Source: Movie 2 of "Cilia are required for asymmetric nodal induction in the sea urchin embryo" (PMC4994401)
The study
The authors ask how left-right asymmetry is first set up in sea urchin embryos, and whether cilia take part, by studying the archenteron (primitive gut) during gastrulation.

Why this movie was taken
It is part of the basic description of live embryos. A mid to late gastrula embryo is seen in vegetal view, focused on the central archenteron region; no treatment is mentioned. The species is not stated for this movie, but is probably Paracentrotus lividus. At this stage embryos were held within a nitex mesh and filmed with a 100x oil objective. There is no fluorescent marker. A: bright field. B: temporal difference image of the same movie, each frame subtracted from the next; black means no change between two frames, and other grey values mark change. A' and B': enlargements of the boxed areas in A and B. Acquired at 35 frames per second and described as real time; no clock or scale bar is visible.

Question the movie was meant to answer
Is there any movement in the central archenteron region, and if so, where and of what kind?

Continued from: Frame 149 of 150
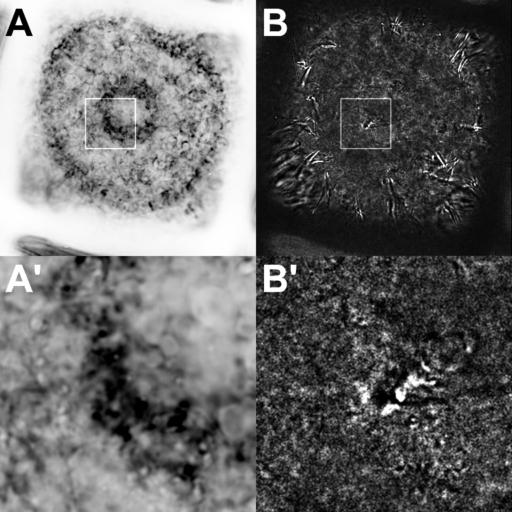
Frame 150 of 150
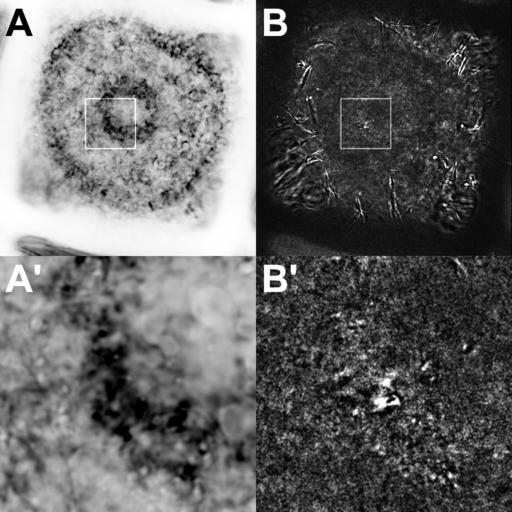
The archenteron's ciliary motion is still under way when the movie ends, but within this last exposure, about 29 ms, its visible stroke contracts from a thick bent shaft reaching into the lumen to a compact bright patch with a small hook. That patch lies slightly along the wall from the old anchor, with a weaker signal between them. It may be the middle of a shaft whose outer part has left the focal plane or moved less, or a second shaft rooted beside the first. Similar contractions earlier were followed both by rests and by renewed wide strokes, so this one cannot be called the start of a pause.

Two specks deeper in the lumen flicker near where small signals lay one exposure before. They may be distal parts of the shaft crossing focus, or separate structures. A thin streak at the third site, on the edge of the lumen, also persists, perhaps another cilium.

Ectodermal cilia keep beating and the gut wall holds still, so the motion remains local to individual cilium-like structures, with neither rotation nor directional flow established.

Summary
The archenteron is a tube of epithelial cells whose apical surfaces face the lumen, and at least one cell on its inner wall probably carries a motile cilium. Through the first 3.2 s or so of the 4.3 s movie the shaft swings about a nearly fixed point, probably because dynein bends an axoneme held by its basal body. Its poses recur in the same order in different bouts: a V into the lumen, a flattened pair, a fork, then a long lean along the gut wall. The pattern repeats about every 8–9 exposures, or 0.25 s. Changing focus suggests a three-dimensional stroke.

Activity comes in uneven bouts. The cilium moves at the start, quiets at about 0.25 s and restarts near 0.7 s. Further apparent rests occur near 1.1–1.2, 2.0–2.2, 2.8–2.9 and 3.4–3.6 s, the last broken by a flicker. From about 3.3 s the strongest signal often lies slightly along the wall from the old anchor and the ordered cycle is lost, so the stroke plane may have changed or a second shaft may have joined in.

Two other luminal sites, one near the opposite wall and one about a quarter turn from the anchor, also give repeated streaks. Ectodermal cilia beat throughout, while the gut wall holds still.

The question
Yes: there is movement in the central archenteron, restricted to small sites at the inner wall and in the lumen. It looks like intermittent ciliary beating, not tissue movement. The movie answers clearly that movement exists and where, but only partly what kind. Frames 2, 25, 46 and 107 show the same pose at one anchor; frames 36–38, 48–50 and 110–112 show the same ordered sweep; frames 38–44 and 96–105 show stopping and restarting. Streaks near the opposite wall in frames 14–17, while the main cilium is quiet, and at the third site in frame 92 make several cilia probable. Without a ciliary marker, identity is inferred. The order would mean about four beats per second, slower than the roughly 10 Hz reported in sea urchin embryos (PMC5589754), but a faster beat could produce it by undersampling. Direction and rotation therefore stay unresolved, and neither flow nor a role in left-right asymmetry is shown.

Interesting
First, three rests (from frames 8, 39 and 97) follow the same long lean along the wall, and three restarts (frames 24, 44, 105) begin with similar shapes. The cilium may halt at one stage of its cycle, perhaps through calcium acting on dynein or through mechanical load in a confined lumen, while ectodermal cilia continue. I am fairly confident about the recurring poses, less about the cause; the rest after frame 69 does not clearly follow the rule. Filming at several hundred frames per second through several focal planes, with calcium imaging, would test it.

Second, the main cilium and the two other luminal sites show no consistent timing: each can move while another is quiet. Yet a neighbouring wall site often flares as the main cilium restarts (frames 24–25, 44, 105). That could be a coupled neighbour or one long shaft crossing focus twice. My confidence is low. Labelled axonemes and basal bodies would count the cilia; ablating one would test coupling.

Third, a small speck recurs at nearly the same place in the lumen throughout, including rests of the main cilium (for example frames 20, 59, 93, 122 and 131). A nearly end-on cilium or a tethered granule could produce it; a freely drifting particle is unlikely. My confidence is low to moderate. Focal stacks and tracer beads could identify it and reveal any flow.

